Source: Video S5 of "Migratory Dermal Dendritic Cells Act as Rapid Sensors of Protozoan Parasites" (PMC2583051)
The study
The authors use intravital two-photon microscopy in the ear skin of living, anaesthetised mice to film skin dendritic cells, in undisturbed skin and after various treatments, including a protozoan parasite.

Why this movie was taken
It tests the role of Gαi protein-coupled receptors, which include chemokine receptors, in the behaviour of dermal dendritic cells. The CD11c-YFP mouse received pertussis toxin, an inhibitor of these receptors, systemically (intravenous, 30 ng/g body weight). Video S4 is the companion movie without toxin. One representative dermal dendritic cell is shown, labelled by cytoplasmic YFP (yellow). The red square is the computed cell centroid and the red line is its track over the observation period; both are overlays, not fluorescence. Each frame is a maximum projection of a 21 µm stack. The methods give one stack every 30 s for the study in general; no clock is printed. The length of the white scale bar is not stated for this movie.

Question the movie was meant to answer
How do the shape and position of a dermal dendritic cell behave over time when Gαi signalling is inhibited?

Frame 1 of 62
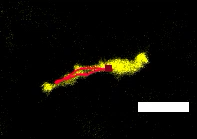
The cell is a dermal dendritic cell, a sentinel that samples the collagen-rich dermis for antigen and pathogens. In other work, such cells crawl through the interstitium in an amoeboid way: actin-driven protrusions extend at the front, and actomyosin contraction brings up the body and rear. Chemokine receptors can bias this machinery through Gαi, acting via Gβγ, PI3K and Rac. Pertussis toxin ADP-ribosylates Gαi and uncouples it from its receptors, so the experiment asks whether the cell's motility and shape changes need that input. CD11c-driven YFP fills the cytoplasm, so it reports where cell volume lies, not actin or receptor activity.

At the start, the treated cell is strongly elongated. Most of its cytoplasm sits in a thick body with a short, blunt lobe at one end, while a long, thin process extends from the other and ends in a small bulb. The cell has therefore not rounded up under toxin. A single frame cannot show whether the process is an advancing protrusion, a probing dendrite or a trailing tail; the matrix probably helps to set its axis.

The overlaid track already covers the whole observation period and runs along this process, so the centroid will shift along the cell's long axis. That could mean crawling, or cytoplasm redistributing within an anchored cell.

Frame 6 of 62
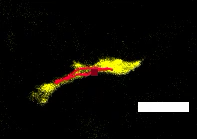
The toxin-treated cell is polarising toward its thin process: that end is protruding while the opposite lobe is being drawn in. The small bulb at the process tip first puts out a short extension, which shortens and is replaced by another at a different angle, and the tip then broadens into a dim, forked fan beyond the still-bright bulb. This trial-and-error spreading is probably driven by actin polymerisation, so the process now looks like a leading protrusion rather than a trailing tail.

At the other end, the blunt lobe thins to a taper and pulls back slightly, as expected if actomyosin contraction were squeezing cytoplasm forward. A short side branch midway along the process also becomes more distinct.

The thick body has advanced only a little. The centroid's larger shift therefore mostly reflects cytoplasm being redistributed into the tip, not yet whole-cell displacement. If the toxin has blocked Gαi in this cell, protrusion and retraction do not strictly require that input.

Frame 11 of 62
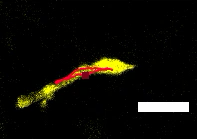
The dendritic cell is committing to one front: it extends the process tip steadily and withdraws competing protrusions. The forked fan first spreads into a broad, dim sheet, thin enough to hold little cytoplasm, as expected of an actin-driven lamella. The sheet then narrows into an arm, and YFP gathers in a new bulb at its far end, showing that cytoplasm is filling the extension. A small spur persists beside the old bulb, which stays almost in place, perhaps where the matrix confines or holds the process.

The midway side branch splits into fine spikes and then disappears, while the rear tapers to a point and shortens slightly. Losing side protrusions as one front grows would fit competition for actin machinery or membrane, though the movie cannot show which.

The thick body still lags, so the cell is lengthening more than translocating, and the centroid again moves mainly with redistributed cytoplasm. Under toxin, this front persists rather than merely flickering.

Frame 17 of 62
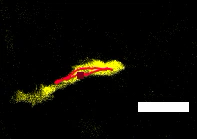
The dendritic cell is now bringing its body after the front, the step that had lagged. The rear spike collapses quickly into the body within a frame or two, leaving a rounded end that then creeps forward more slowly. Cytoplasm meanwhile moves into the base of the process: a dim bulge there fills, and the once-single body becomes two bright lobes separated by a notch. Actomyosin contraction at the rear probably drives this flow. The notch could be a contractile constriction or a tight spot in the collagen; cytoplasmic YFP cannot distinguish them.

The leading end gains little length. It loses the spur beside the old bulb, spreads again into a dim fan and narrows toward a new angle, so the front is still exploring. The tip bulb has dispersed, so the filling I described earlier was transient. The old bulb holds its place, consistent with a local anchor or confinement. The centroid stalls, then moves forward as the body shifts, so rear retraction and forward flow continue in this toxin-treated animal.

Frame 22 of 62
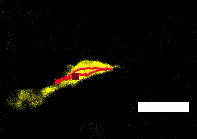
The dendritic cell keeps pulling its rear in while the front partly withdraws and is rebuilt, so the two ends are only loosely coupled. The front first loses its dim tip, drawing back by about a fifth of its reach beyond the old bulb by frame 19, then spreads again into a broader fan that passes its earlier limit. The fan stays dim, so it is probably a thin actin-driven sheet with little cytoplasm.

The rear lobe meanwhile shrinks steadily toward the notch, which stays in place until the lobes merge into one tapered spindle. A stationary notch fits a tight spot in the matrix slightly better than a travelling contraction ring, but does not settle it. At the end the rear leaves a thin thread behind, probably a retraction fibre on a lingering adhesion, though a new spike is possible.

The old bulb stretches into a bright neck without advancing, as expected of a confined passage. The centroid stalls while the front is short, then steps forward, so movement under toxin is intermittent but continues in the same direction.

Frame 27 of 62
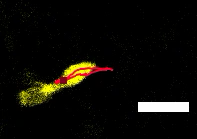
The dendritic cell is now shortening from both ends, and cytoplasm is collecting around the passage it must cross. The rear thread fades within a frame or two without growing, which favours a retraction fibre over a new spike. The rear margin then pulls in steadily, and the spindle-shaped body compacts into a blunt oval, probably under actomyosin contraction.

Some of the displaced cytoplasm appears to move forward: the bright neck thickens and fills from about frame 25, while a narrower link still joins it to the body. The neck barely shifts, so local confinement or anchorage remains plausible, and the body has not yet passed through.

The front fan draws back and narrows but does not collapse, and in the last two frames a faint new protrusion rises beside the neck, so the leading end is again testing another direction. The cell's YFP as a whole shifts forward at every step. The overlaid centroid's brief slip back near frames 24–25 is therefore not a reversal of the cell; it may reflect how the tracking handles the dim fan. Under toxin, rear retraction continues even while the front is losing ground.

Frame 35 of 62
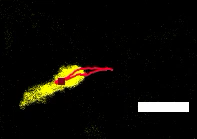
The dendritic cell draws its rear in again, makes one more push at the front, then gathers its cytoplasm without gaining ground. The rear margin advances quickly until about frame 31 and then nearly stops, leaving a rounder body closer to the neck.

Meanwhile the faint protrusion beside the neck disappears, and a dim bud on the opposite side appears around frame 30 and is largely withdrawn one frame later. The main front lengthens to its limit at about frames 31–32, then narrows to a point and shortens to roughly its starting position. As it shrinks, the neck and front fill and the link to the body widens, so cytoplasm is probably shared between them. The neck stays put, and the bulk of the body has still not passed it.

The centroid peaks with the front, then slips back. It is near the far end of the two-stranded track, which suggests a reversal rather than the continued one-way progress I had implied. Loss of a stable front or matrix resistance could each explain the stall under toxin.

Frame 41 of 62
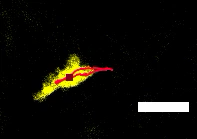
The dendritic cell is reversing polarity: it dismantles its old front while its former rear starts to advance, which supports the reversal suspected earlier. The old front shortens from the start of the interval, splits into two spikes at frame 38, then loses one by frame 40 and is left as a short stub. The neck shrinks as cytoplasm leaves it but still holds its place, again consistent with local confinement or anchorage.

Meanwhile the rounded body gradually extends and tapers back along its earlier path. Only at frames 40–41 does it put out a broad, dim lobe from its flank, at an angle to the main axis; this is probably an actin-driven trial front. Because retraction starts first, loss of the old front may release membrane, actin machinery or tension for new protrusions, but that is a guess.

The centroid moves steadily back, partly through redistribution. Under toxin, this cell can therefore still switch direction, with no external cue identifiable here.

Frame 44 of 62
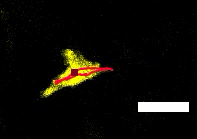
The dendritic cell is continuing its reversal, but it now supports three competing ends rather than one committed new front. The flank lobe I called a trial front persists: it lengthens, narrows and tilts toward the old front, and its tip brightens by frame 44, so cytoplasm is entering it. From frame 43, a dim sheet spreads between this lobe and the advancing former rear, probably a thin actin-driven lamella. The former rear extends more slowly, a little further along its earlier path.

The old front keeps losing ground. A dim shoulder beside the neck disappears by frame 42, then the stub shortens and the neck thins and dims without clearly moving, again fitting local confinement or anchorage while cytoplasm drains back into the body.

The centroid moves back at each step, partly because cytoplasm is redistributed. Under toxin, the cell can still build and fill a side protrusion while withdrawing an old front; whether this lobe will steer the cell is not yet clear.

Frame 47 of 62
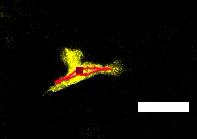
The dendritic cell is completing its polarity switch: the former rear now builds a real leading edge and the old front becomes the tail. A faint point appears at the former rear in frame 45, lengthens, then flares into a dim fan by frame 47, probably a thin actin-driven sheet. It heads back along the cell's earlier path, perhaps because the matrix is already open there.

At the opposite end, the bright neck loses its bulbous shape by frame 46, tapers to a thread and pulls in slightly. The hold I inferred there is therefore loosening, and the thread is probably a retraction fibre on a lingering adhesion.

The flank lobe has not yielded: its tip broadens to two corners and its base fills. The dim sheet linking it to the former rear recedes, leaving a notch between two rival protrusions. The centroid keeps moving back. Under toxin, the cell can rebuild a front at its former rear, although it has not resolved the competition.

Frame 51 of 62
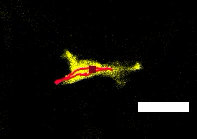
The dendritic cell is resolving the competition: the former rear wins as the new front, and both rivals drain into it. The fan there shoots out a thin spike by frame 48, which then lengthens only slowly while its tip brightens into a bulb by frame 51. The stalk behind stays dim, so cytoplasm has probably passed through a slender link, much like the bulb-tipped process at the start. A dim second branch persists from the fan's base, so the front is still forked.

The flank lobe loses its broad corner and narrows from its base outward, but its tip barely recedes, suggesting that it empties before it detaches. The old front's tail shortens throughout; its thread is faint at frame 50 and gone at frame 51, which supports a retraction fibre and the release of the old anchor. Rear contraction probably helps drive this flow.

The centroid moves faster than over the first step. Under toxin, the cell can therefore finish repolarising and drag its volume after the new front.

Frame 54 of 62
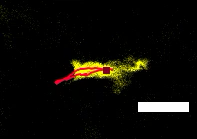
The dendritic cell is releasing its last rear holds and moving its volume into the new front. The old front's tail fades and draws in through frame 53, leaving a blunt rear by frame 54. The flank lobe first narrows to a rod while its tip shifts only slightly, losing roughly 40% of its remaining YFP by frame 53. The rod itself is still bright when it collapses to a stub between frames 53 and 54. So the lobe drains mainly by thinning, and its last cytoplasm is pulled in with the tip. A slow hold followed by a sudden recoil fits an adhesion or matrix snag giving way under actomyosin tension.

At the front, the tip bulb creeps ahead and broadens, the stalk fills, and a dim sheet spreads beside it from frame 53. The second branch widens and lengthens too, so the front remains forked. The cell's YFP shifts toward this front by a similar amount at each step. The overlaid centroid instead jumps at frame 54, so the jump should not be read as a burst of movement. The centroid is now near the starting end of its track: under toxin the cell remains motile, but its net displacement is becoming small.

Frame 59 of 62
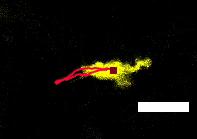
The dendritic cell is moving its body into the new front rather than extending further, again with front and rear only loosely coupled. The front tip gains a little ground by about frame 56 and then holds. The remnant of the flank lobe is absorbed, and the rear draws in and tapers, fastest up to frame 56 and more slowly after. YFP fills the formerly dim base of the front, so the body's bright mass now reaches the fork. Rear actomyosin contraction probably drives this flow.

The dim sheet beside the main process recedes, leaving a brighter, narrower stalk with a bulbous tip. The second branch broadens at frame 55, tilts toward the main front, then shortens and brightens by frame 59. It may be withdrawing, or simply filling as the body catches up with it; the fork is not yet resolved.

Most of the YFP shift comes by frame 57 and then slows, in step with the rear. The overlaid centroid lags this, pausing until frame 56 before reaching the starting end of its track. Under toxin, this cell has therefore travelled out and back: it is motile, with almost no net centroid displacement so far.

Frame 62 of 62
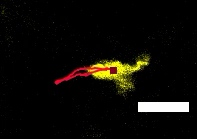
The dendritic cell ends the movie still motile, reopening the competition at its front while its rear draws in. The second branch swings away from the main process and shoots out within one frame (frame 60), holds its length, then broadens into a dim fan by frame 62. It carries little cytoplasm, as expected of a young actin-driven protrusion. The main process gains no clear length, but its bulbous tip narrows and then spreads a dim fringe to one side, so both ends of the fork are probing.

The rear tapers in slightly, mostly after frame 60, probably under continued contraction, yet the centroid only slips back and recovers.

The centroid finishes within about a tenth of the initial cell length of its start, after an out-and-back excursion. The bright body itself stops a similar distance short of where it began, toward the old front; the centroid hides this because the long first process, which had drawn it that way, is gone. In this one cell under toxin, protrusion, rear retraction and repolarisation all persist, arguing against a strict Gαi requirement if the block was effective. Subtler effects on speed or direction need comparison with untreated cells.

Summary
A dermal dendritic cell probably moves by pushing out actin-driven protrusions, filling one with cytoplasm and contracting its rear. CD11c-YFP shows only the resulting shape and cytoplasm distribution. Times assume 30 s per frame, the interval on the clock of the study's untreated-skin movie (Video S3).

In frames 1–11 (0–5 min), the toxin-treated cell extended its thin process while the body lagged. By frame 17 (8 min), the rear had rounded and cytoplasm had moved forward. The rear kept advancing until about frame 31 (15 min), while the front repeatedly drew back in part and spread again. The cell's YFP then peaked toward the front and stalled, with the body still behind a nearly stationary neck.

From about frame 33 (16 min) the old front withdrew, and by frame 41 (20 min) a flank lobe had emerged. The former rear built a fan by frame 47 (23 min) and a bulb-tipped process by frame 51 (25 min). The flank lobe drained by thinning and collapsed at frame 54 (26.5 min). By frame 62 (30.5 min) the body had come most of the way back, stopping about a tenth of the initial cell length short, with a forked front still probing.

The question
The movie answers this clearly for one cell, but only partly for Gαi. Shape stays dynamic: the cell extends, compacts, branches and reverses polarity (frames 1, 17, 41, 51, 62). Position does not progress. The centroid travels about half the initial cell length (about one scale bar), turns near frames 31–32, and returns with almost no net displacement, staying within the cell's original footprint. Some of its smaller jumps and slips (frames 24–25, 54) are not matched by the YFP as a whole.

The untreated cell in Video S4 behaves differently. In 20 frame intervals (10 min at the same rate) its centroid moves two scale bars in an almost straight line, while the toxin-treated cell covers at most about one in any equal period. This assumes the two equally drawn bars mean the same length. The untreated cell also puts out a side lobe (frames 11–15 of Video S4) but reabsorbs it and keeps its direction.

If the block worked, protrusion, contraction and repolarisation do not strictly need Gαi, and the contrast fits a loss of persistent, productive movement. "Motile" in the notes does not mean sustained migration. One pair of chosen cells cannot prove the effect: untreated cells in Video S3 vary, and at least one barely leaves its place in 15 min. Many tracks are needed.

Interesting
1. The returning cell reuses its path, and its final main process lies close to where its original rear lobe stood. Collagen may offer fixed channels, or the cell may have opened one. I am confident of the overlap, less so of the cause. Second-harmonic collagen imaging during tracking could test it.

2. The old bulb, later a neck, stayed nearly in place until about frame 44. The body never passed it, although up to about a third of the displayed YFP lay beyond it near frames 31–32. Cytoplasm could therefore pass when the body did not, which fits a narrow pore that holds back the nucleus, or an adhesion. In other work, amoeboid leukocytes use the nucleus as a gauge to choose larger pores (PMC12307229). The stationarity is clear; the mechanism is a guess. A nuclear label with collagen imaging, plus integrin blockade, could separate these.

3. Withdrawal of the old front preceded the flank lobe, and the lobe later collapsed as the former rear became the front. In other work, dendritic cells at a channel junction retract all but one protrusion, and local microtubule depolymerisation triggers the retraction through RhoA and actomyosin (PMC7265309). That could act here, as could competition for actin machinery or membrane. The order is fairly clear in this cell; causation is not. Reporters for microtubule ends and myosin, with local photoactivation of Rac at one end, could test whether one front suppresses others.

